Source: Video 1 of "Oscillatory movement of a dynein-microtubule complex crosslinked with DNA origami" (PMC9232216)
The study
The authors build a simplified, cell-free model of the machinery of cilia and flagella from microtubules, outer-arm dynein extracted from Chlamydomonas flagella and, in some experiments, DNA-origami rods as links between microtubules. They examine its structure by electron microscopy and its motility by fluorescence microscopy and optical trapping.

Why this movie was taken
It tests the motility of dynein-microtubule complexes (microtubules crossbridged by dynein); the caption does not mention DNA-origami links. The complexes were formed in solution and adsorbed to the glass of a chamber containing caged ATP, which a UV flash converts to usable ATP. Microtubules were polymerised from purified porcine brain tubulin; the visible signal is rhodamine-labelled tubulin, and dynein itself is not labelled. Single grayscale panel, recorded at 400 ms per frame; printed clock from 0 to 14.4 s; scale bar 5 µm. White arrowheads were added by the authors to point out some microtubules. The exact time of the UV flash is not stated, and the large bright round spot is not explained.

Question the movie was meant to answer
What, if anything, do the microtubules in these complexes do once ATP is released?

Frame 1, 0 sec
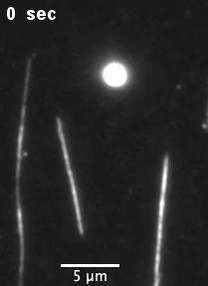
The filaments here are dynein-microtubule complexes, a stripped-down axoneme in which brain microtubules are crossbridged by Chlamydomonas outer-arm dynein. In a flagellum, this dynein anchors its tail on one doublet's A-tubule in an ATP-insensitive way, while its heads bind the neighbouring B-tubule through their stalks. ATP releases the heads, and repeated power strokes toward the minus end slide the doublets past each other. Nexin links and basal attachments limit that sliding and convert it into bending. Here those constraints are missing, so releasing caged ATP tests what dynein crossbridges can do alone: slide microtubules apart, bend them, let them detach, or leave them in place.

At clock 0 the complexes look intact, each a single line with no visibly separated partner: one roughly 10 µm long, with two longer ones running out of view. The rhodamine-tubulin signal is stronger in some complexes and varies along the longest one, which probably means different numbers of overlapping microtubules, although uneven labelling or focus could contribute. Dynein is unlabelled, so its crossbridges are inferred. If ATP is still caged, the heads should be in rigor, locking the microtubules together, but one frame cannot show stillness or tell whether the flash has come.

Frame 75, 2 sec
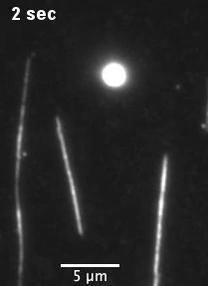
The complexes stay locked for these 2 s. No microtubule slides out, splays away or bends, and the ends and bright stretches of each complex keep their places. The only displacement, under 0.1 µm, is shared by every complex and the bright spot, so it is drift of the field rather than motor activity.

This stillness fits dynein heads in rigor with ATP still caged. In other assays, outer-arm dynein with ample ATP moves microtubules at micrometres per second, so active sliding would probably have shown by now. Rigor is not the only possible brake, though. The ends do not visibly fluctuate and the longest complex keeps its gentle curve, so adsorption to the glass is probably holding at least one microtubule of each complex along its length. Sliding within a uniformly labelled overlap could also be hard to see until an end emerges. The interval therefore serves as a likely baseline, but does not itself establish when ATP was released.

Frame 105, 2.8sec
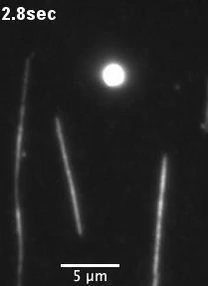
The dynein crossbridges still hold the complexes together, with no clear sign of having released or begun stroking. No complex has shortened, split or bent, and their ends stay in place apart from a tiny shift shared by the whole field.

What does change, abruptly between 2.4 and 2.8 s, is the rhodamine signal, which weakens by about a fifth in every complex and in the bright spot at once. Microtubules leaving or depolymerising would dim individual complexes by different amounts and change their lengths, so this is a change in illumination or exposure. It might accompany the UV flash, for instance if the excitation light was cut before this exposure ended, but the frames cannot confirm that.

The stillness up to this point is what rigor crossbridges, glass attachment or both would give. If ATP has just been freed, the heads would next detach and begin cycling.

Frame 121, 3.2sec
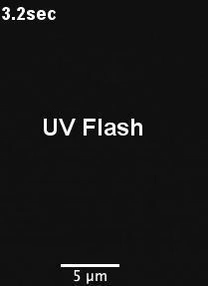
ATP is now being freed around the dynein crossbridges: the authors mark the UV flash at 3.2 s. That makes the preceding stillness a true pre-release baseline, with the heads presumably in rigor. The complexes kept their shape and position up to 2.8 s, so the simultaneous loss of all rhodamine signal reflects blocked imaging or an inserted title frame, not microtubule disassembly. The dimming at 2.8 s was probably the start of the same switch.

Whatever the microtubules do during the flash is hidden. Caged ATP typically photolyses within milliseconds to tens of milliseconds. ATP binding in the motor ring should then weaken the stalk's grip, while the ATP-insensitive tail stays attached, letting heads rebind and stroke. These brain microtubules have no A- and B-tubules to fix dynein's orientation, so dyneins may face both ways across a pair. Sliding would then require one orientation to prevail; balanced teams could stall.

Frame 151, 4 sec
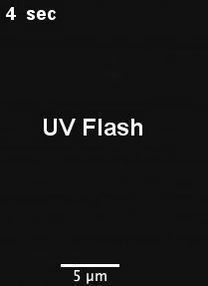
The complexes probably now sit in released ATP, but their response stays hidden: no rhodamine-tubulin signal is visible from 3.2 to 4 s, so these frames show neither sliding nor its absence. The flash label spans this whole interval, so my earlier note was too precise in placing release at 3.2 s; ATP may have come as a brief pulse or built up over a longer exposure.

The hidden time matters because dynein's cycle takes a fraction of a second or less. At the micrometres-per-second speeds known from other outer-arm dynein assays, a free microtubule could slide a micrometre or more in 0.8 s, and a short overlap could already separate. Opposed dynein teams or attachment to the glass could instead delay movement. When the complexes reappear, their ends and overlaps should therefore be compared with the pre-flash positions, since the start of any sliding may have been missed.

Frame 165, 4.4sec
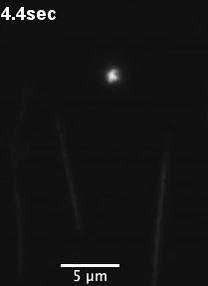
Dynein has probably begun to slide microtubules while the complexes were hidden. They come through the flash still polymerised, confirming that the blackout was not disassembly, but two no longer end where they did. In the brighter complex a faint tip now reaches roughly 0.6–0.9 µm beyond its pre-flash end, as a microtubule pushed along a held partner would. The longest complex, which ran out of view before the flash, now appears to end about 1 µm inside the view, so a microtubule there has probably withdrawn. The rhodamine signal is only about a tenth of normal, so faint ends could be missed: the tip's advance is a minimum, and the withdrawal needs confirming in better light.

The upper half of the longest complex also looks uneven and kinked rather than gently curved, with a hint of a second strand alongside. That would fit a microtubule being pushed against a partner held to the glass.

The short complex is still about 10 µm long and straight, with no clear displacement. Opposed dyneins, too few cycling heads or attachment to the glass could be holding it.

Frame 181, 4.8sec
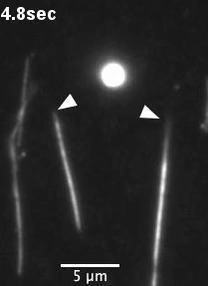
Dynein is now sliding microtubules in all three complexes. With the rhodamine signal restored, the brighter complex's upper tip lies about 3 µm beyond its pre-flash end, roughly 2 µm farther than at 4.4 s, or about 5 µm/s. If that speed was constant, the run began only 0.1–0.2 s before the 4.4 s view, within or just after the flash period. The faint tip is a microtubule emerging from a thicker overlap that stays behind.

The short complex has moved less: its upper tip extends about 0.4 µm and the lower edge of its bright overlap has drawn back about 0.7 µm, as expected if one microtubule slides upward along a partner.

The longest complex's lower end is now clearly inside the view, where it ran past the edge before the flash, so a microtubule there has withdrawn upward by at least about 1 µm. Its two pre-flash bright stretches have evened out, as shifting overlaps would do. Its upper half resolves into two microtubules that cross and diverge, with a bend where they meet the straighter lower stretch. One upper strand keeps its old place, probably held by the glass, so the pushed microtubule has probably splayed away from it, although loosened crossbridges could contribute.

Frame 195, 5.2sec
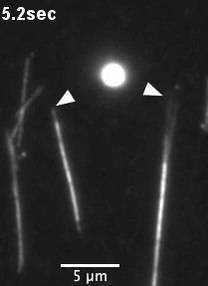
Dynein keeps sliding microtubules out of the two arrowed complexes. In the brighter complex, the tip advances about 2 µm in 0.4 s, roughly 5 µm/s, while the bright overlap behind it stays put. That directed run suits ATP-driven stroking along a held partner better than passive release. The blurred extension looks forked: either two microtubules are emerging, or one free end swung during the exposure.

In the short complex, the upper tip advances only about 0.4 µm, roughly 1 µm/s. Its lower extreme barely moves, but the signal just above it fades as the overlap's edge draws back by a similar distance, so one microtubule is withdrawing there and leaving its partner behind. Opposing dyneins or patchy glass attachment could explain the slower speed.

In the longest complex, the lower end draws up by about another 0.4 µm while one strand splays out sharply above and a short end begins to project at the bend. One microtubule is probably sliding upward past an upper partner that keeps its place, and pushing against that held region drives the separation.

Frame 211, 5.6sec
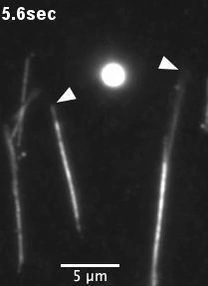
Dynein keeps driving the faint microtubule out of the brighter complex at a similar speed: its tip advances another 2 µm or so in 0.4 s, about 5 µm/s. Both steps in the rhodamine signal behind it, including the short end where it diverges, stay put, so it is probably sliding along partners held to the glass. The extension is now a single strand, so the fork at 5.2 s was probably one free end swinging during the exposure. The short complex's tip creeps up only about 0.3 µm, and its overlap's lower edge draws back about as far, perhaps because fewer dyneins pull or opposing ones resist.

The longest complex keeps sliding as well as splaying. The short end at its bend projects about 0.5 µm further, while the brighter signal withdraws about 0.7 µm from the lower end and leaves a faint tail, and bright marks along the lower stretch shift the same way. One microtubule is therefore moving upward as a unit along a held partner, whose own lower end is now the faint tail. The splayed strand curves and blurs, probably because its free end fluctuates.

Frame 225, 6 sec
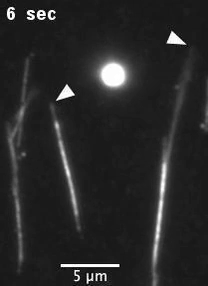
Dynein keeps driving the microtubule out of the brighter complex without slowing: its tip advances about another 2 µm in 0.4 s, a third successive step near 5 µm/s. The thicker overlap and short diverging end behind it stay put, so the partner is still held while this microtubule runs one way. At the same time the rhodamine signal drops where the bundle crosses the edge of view, as expected if the runner's trailing end has just been pulled into sight; the runner would then be about 19 µm long, with some 10 µm still overlapping its partners. Steady speed suggests little opposition, probably because one dynein orientation dominates. The broad, faint outer part is probably a free end fluctuating during the exposure.

The short complex slows, its tip gaining only 0.1–0.2 µm after steps of about 0.4 and 0.3 µm. Opposing dyneins, glass attachment or crossbridges resisting the slide could brake it. With the same ATP available, local geometry probably explains the contrast.

In the longest complex, upward sliding almost stops, its lower edge gaining under 0.2 µm; the short end at the bend mainly shifts sideways, and the splayed strand fades, perhaps moving out of focus.

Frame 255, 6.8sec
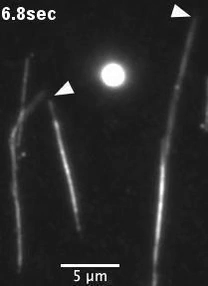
Dynein keeps extruding the brighter complex's microtubule, but the run is slowing: its tip gains about 1.5 µm by 6.4 s and about 1 µm by 6.8 s, from roughly 4 to 2.5 µm/s, after steps near 5. A drop in rhodamine signal travels up the lower bundle meanwhile, so the trailing end is following and roughly 7 µm of overlap remains. The thicker overlap stays put. The emerged strand has also swung sideways, and by 6.8 s it lies sharp and straight through a stationary speck and alongside the short diverging end. It has probably settled near the glass, where drag or sticking could slow it; dwindling dynein overlap could also contribute.

The short complex creeps on rather than stalling, its tip gaining about 0.3 µm in 0.8 s while its lower end holds.

In the longest complex, sliding stops by 6.4 s and then reverses: the bright marks and lower edge of the moving microtubule shift down by 0.3–0.4 µm, while its short projecting end draws back into the bend and the sharp kink relaxes. Opposing dyneins could be pulling it back, though elastic recoil of the bent strands would look similar. The splayed strand reappears sharper and apparently longer, so its earlier fading was not loss.

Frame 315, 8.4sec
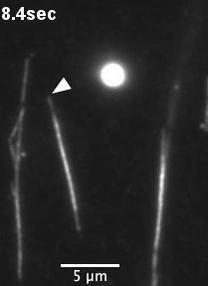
Dynein has now pushed the brighter complex's microtubule so far that its tip leaves view: it gains roughly 1 µm by 7.2 s and is gone by 7.6 s. Its trailing end keeps following up the bundle but slows to about 1 µm/s by 8.4 s, with only 3–4 µm of overlap left, so speed falls as the dynein-bearing overlap shrinks. The emerged strand separates from the short diverging end, blurs and almost disappears by 8.4 s, probably lifting out of focus, so any settling near the glass was brief. The short diverging end also hops up about 0.7 µm by 7.6 s, so it belongs to a second microtubule that can slide.

In the longest complex, the reversal continues: the lower edge and bright marks move about 1.2 µm downward together, at roughly 0.7 µm/s. The bend opens into a loop between two strands. The splayed strand is gone from the crossing by 7.6 s and a blurred patch drifts beside the complex until 8 s, so that strand has probably been released.

The short complex pauses, then creeps about 0.4 µm after 7.6 s, fitting an intermittent brake.

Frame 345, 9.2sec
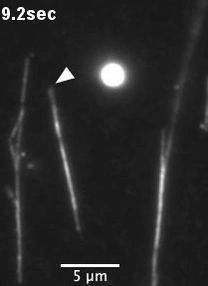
Dynein probably starts a second microtubule sliding in the short complex. Its upper tip gains about 0.6 µm in 0.8 s, faster than before, and the segment beyond the old overlap becomes two to three times brighter while the middle of the overlap dims by a similar amount. The complex's total rhodamine signal is unchanged, so the same microtubules are being redistributed. The lower edge of the overlap does not move, so the first microtubule has nearly stalled and another, whose trailing end lies inside the overlap, is now being extruded beside it. A dim gap and slight kink partway along by 9.2 s may mark where a strand buckled or an end withdrew.

In the brighter complex, the emerged microtubule returns to focus as a continuous strand from the fork past the edge of view, so its fading by 8.4 s was loss of focus, not detachment.

In the longest complex, the downward slide slows: the lower end extends only about 0.4 µm further. A short strand about 1 µm long swings outward from the lower stretch, probably a free end with lost crossbridges. A spot that settles beside the bend might be an end of the released strand or unrelated debris.

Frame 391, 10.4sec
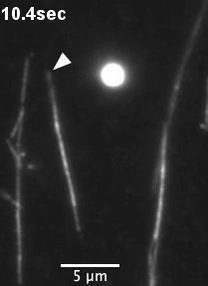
Dynein keeps extruding a microtubule from the short complex, now without pauses: its tip gains about 1.2 µm in 1.2 s, roughly 1 µm/s. The upper edge of the bright overlap and the faint lower end stay put, so the partner is still held, but the lower middle of the overlap dims progressively from below. A trailing end is probably travelling through it, following a runner about 9 µm long. The lower edge of the overlap, left by the first slider, recedes only about 0.2 µm, so the two microtubules move at different speeds.

In the brighter complex, the fork closes between 9.6 and 10.4 s as the emerged microtubule comes to lie along the short diverging end. Dynein rebinding could zip them, but chance alignment would look similar. Farther down, two strands now part near the edge of view as the bundle above begins to draw upward, and a faint blurred strand bulges from the overlap, probably buckling or peeling away.

In the longest complex, the downward slide has ended. The loop opens at its kinked apex, leaving two ends. Since one side had just been sliding away, these were probably two microtubules meeting there, not one that snapped. Below, the outward strand lengthens to nearly 2 µm, through peeling or sliding.

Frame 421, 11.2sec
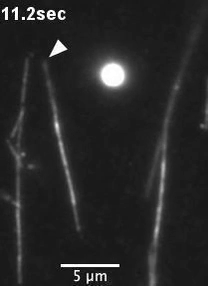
Dynein crossbridges have let go along one flank of the brighter complex. A microtubule about 5 µm long peels outward by 10.8 s, its lower end free and its upper end still joined to the bundle. The faint bulge at 10.4 s was therefore this strand starting to peel, not buckling. Its free end lies close to where the extruded microtubule's trailing end had slowed and it runs into the extended strand, so the flank is probably that microtubule's last overlapping part. The free end barely moves along the bundle by 11.2 s, when the strand blurs. The remaining bundle itself creeps upward by about 0.4 µm in 0.8 s, judged by its bright marks, so other microtubules in it are still sliding. The two strands farther down are no longer resolved.

In the short complex, dynein keeps extruding its microtubule: the tip gains about 1 µm in 0.8 s, in two similar steps. The overlap's upper edge and the faint lower end stay put while its lower middle dims further, so the partner remains held as the runner's trailing end moves up.

The longest complex hardly changes; its two separated ends persist, suggesting that neither is under strong load.

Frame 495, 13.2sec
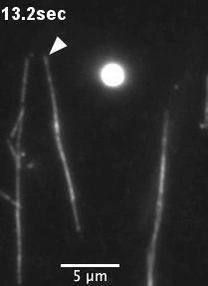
Dynein's fast run in the short complex comes to a stop. Its microtubule advances only about 0.4 µm more by 12 s, then its tip holds for the remaining 1.2 s while looking sharper, probably because it has settled and stuck on the glass. From about 12.4 s the overlap behind it bows slightly, and its lower edge still recedes by about 0.3 µm over the interval, so some dyneins are probably still pushing. A blocked end therefore explains the stop better than exhausted ATP, although opposing heads could also contribute.

In the brighter complex, dynein has probably lost hold of its extruded microtubule. The extended strand and the peeled flank fade together from 11.6 s and are nearly gone by 13.2 s, supporting the idea that they are one microtubule. At 12 s the flank's free end even lies over 1 µm farther back, which suits a loosening strand better than continued extrusion. Lifting out of focus alone remains possible, since this strand faded and returned before. The fading uncovers the remaining bundle, whose upper end now lies about 1.6 µm beyond where the short diverging end was at 9.6 s: a second microtubule has been sliding the same way at roughly 0.5 µm/s.

The longest complex hardly changes, apart from its outward strand sharpening as it reaches the edge of view.

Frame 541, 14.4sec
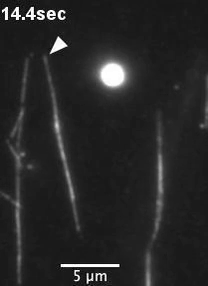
Dynein-driven sliding has run down by the end of the movie, leaving mostly sideways motion. In the brighter complex, the bundle swings its upper end about 0.6 µm toward the short complex, pivoting at a dim stretch that becomes a sharper bend. The bright overlap above this bend now keeps its place along the bundle, so its upward creep has stopped and this is bending without detectable sliding. The dim stretch loses half or more of its remaining signal meanwhile. It lies where the bundle's lower edge pulled away, so it probably contains few microtubules, making it a compliant hinge, and the upper bundle cannot be firmly fixed to the glass now. Residual dynein force, release of stored strain or drag from a loose strand could each move it.

A faint haze beside the lower bundle persists until 13.6 s, and another appears beyond its upper end by 14.4 s. The extruded microtubule may therefore still be nearby out of focus, so full detachment remains unproven.

The short complex's tip stays stalled and its overlap edge almost stops, and the longest complex keeps its splayed arrangement. Blocked ends, opposing dyneins or falling ATP could explain this quiet.

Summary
Outer-arm dynein crossbridges neighbouring microtubules. Without ATP its heads should bind in rigor; ATP lets them detach, rebind and stroke, sliding one microtubule along another. With no added links and no basal attachment, little but the glass and opposing dyneins should limit that sliding.

From 0 to 2.8 s the complexes stayed still. The flash label covers 3.2–4 s, when nothing could be seen. By 4.4–4.8 s all three complexes had already slid. The brighter one extruded a microtubule about 19 µm long at about 5 µm/s until 6 s, then more slowly as its overlap shrank; its tip left view by 7.6 s, its last 5 µm peeled off by 10.8 s and it faded after 11.6 s, probably detaching. The short complex extruded one microtubule slowly, then probably a second at about 1 µm/s from 8.4 to 11.2 s, and stalled by about 12 s. Its partner held, so it lengthened from about 10 to 15 µm while the overlap shrank. In the longest complex a microtubule slid up until about 6 s, then slid back about 2 µm by 9.2 s, while one strand splayed off and a loop opened. By 14.4 s most sliding had stopped.

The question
After ATP release the microtubules slide apart, and some also splay or bend. The movie answers this clearly for sliding: ends keep their places from 0 to 2.8 s, then tips advance along held overlaps while trailing ends follow, and in the short complex the total rhodamine signal is nearly conserved as it shifts into the new segment. Directed micrometre-scale runs do not fit drift or diffusion. In the paper's companion movie, complexes crosslinked with DNA origami barely move after similar flashes, so the flash alone does not displace microtubules.

It answers the mechanism only partly. Dynein is unlabelled, polarity is unknown, and no control without dynein or caged ATP is shown. Bending could be active or follow from sliding against held points, and complete separation is not proven. Extrapolating the fast run puts its start near 4.2 s, but the flash hides the onset.

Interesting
1. Speeds differ about fivefold under the same flash, and even the fastest is modest. Microtubules were reported to glide at 3.6 µm/s over isolated outer-arm dynein on glass, but to be extruded at about 35 µm/s from bundles with densely packed dynein in 1 mM ATP [PMC11496786]. Sparse arrays, opposing dyneins, glass attachment or limited ATP could slow these complexes. I am confident of the difference, less of its cause. Varying dynein density and released ATP, with orientation mapped by electron microscopy, would test this.

2. Two complexes contain more than one slider. In the brighter one, the shorter upper end hopped about 0.7 µm by 7.6 s and crept about 1.6 µm more between 9.6 and 13.2 s, with bright marks in the bundle moving alike. In the short one, the tip outran the first trailing end after 8.8 s. Microtubules in one bundle may engage different dynein teams. My confidence is fairly high; microtubules labelled in different colours would settle it.

3. The longest complex reversed. Its moving microtubule's lower edge and internal marks rose, paused near 6–6.4 s and returned together, so the reversal itself is clear. Oppositely oriented dyneins could alternate, but elastic recoil is possible, so my confidence in the cause is low. Single-orientation dynein arrays, compared with mixed ones and imaged faster with both ends marked, would help.

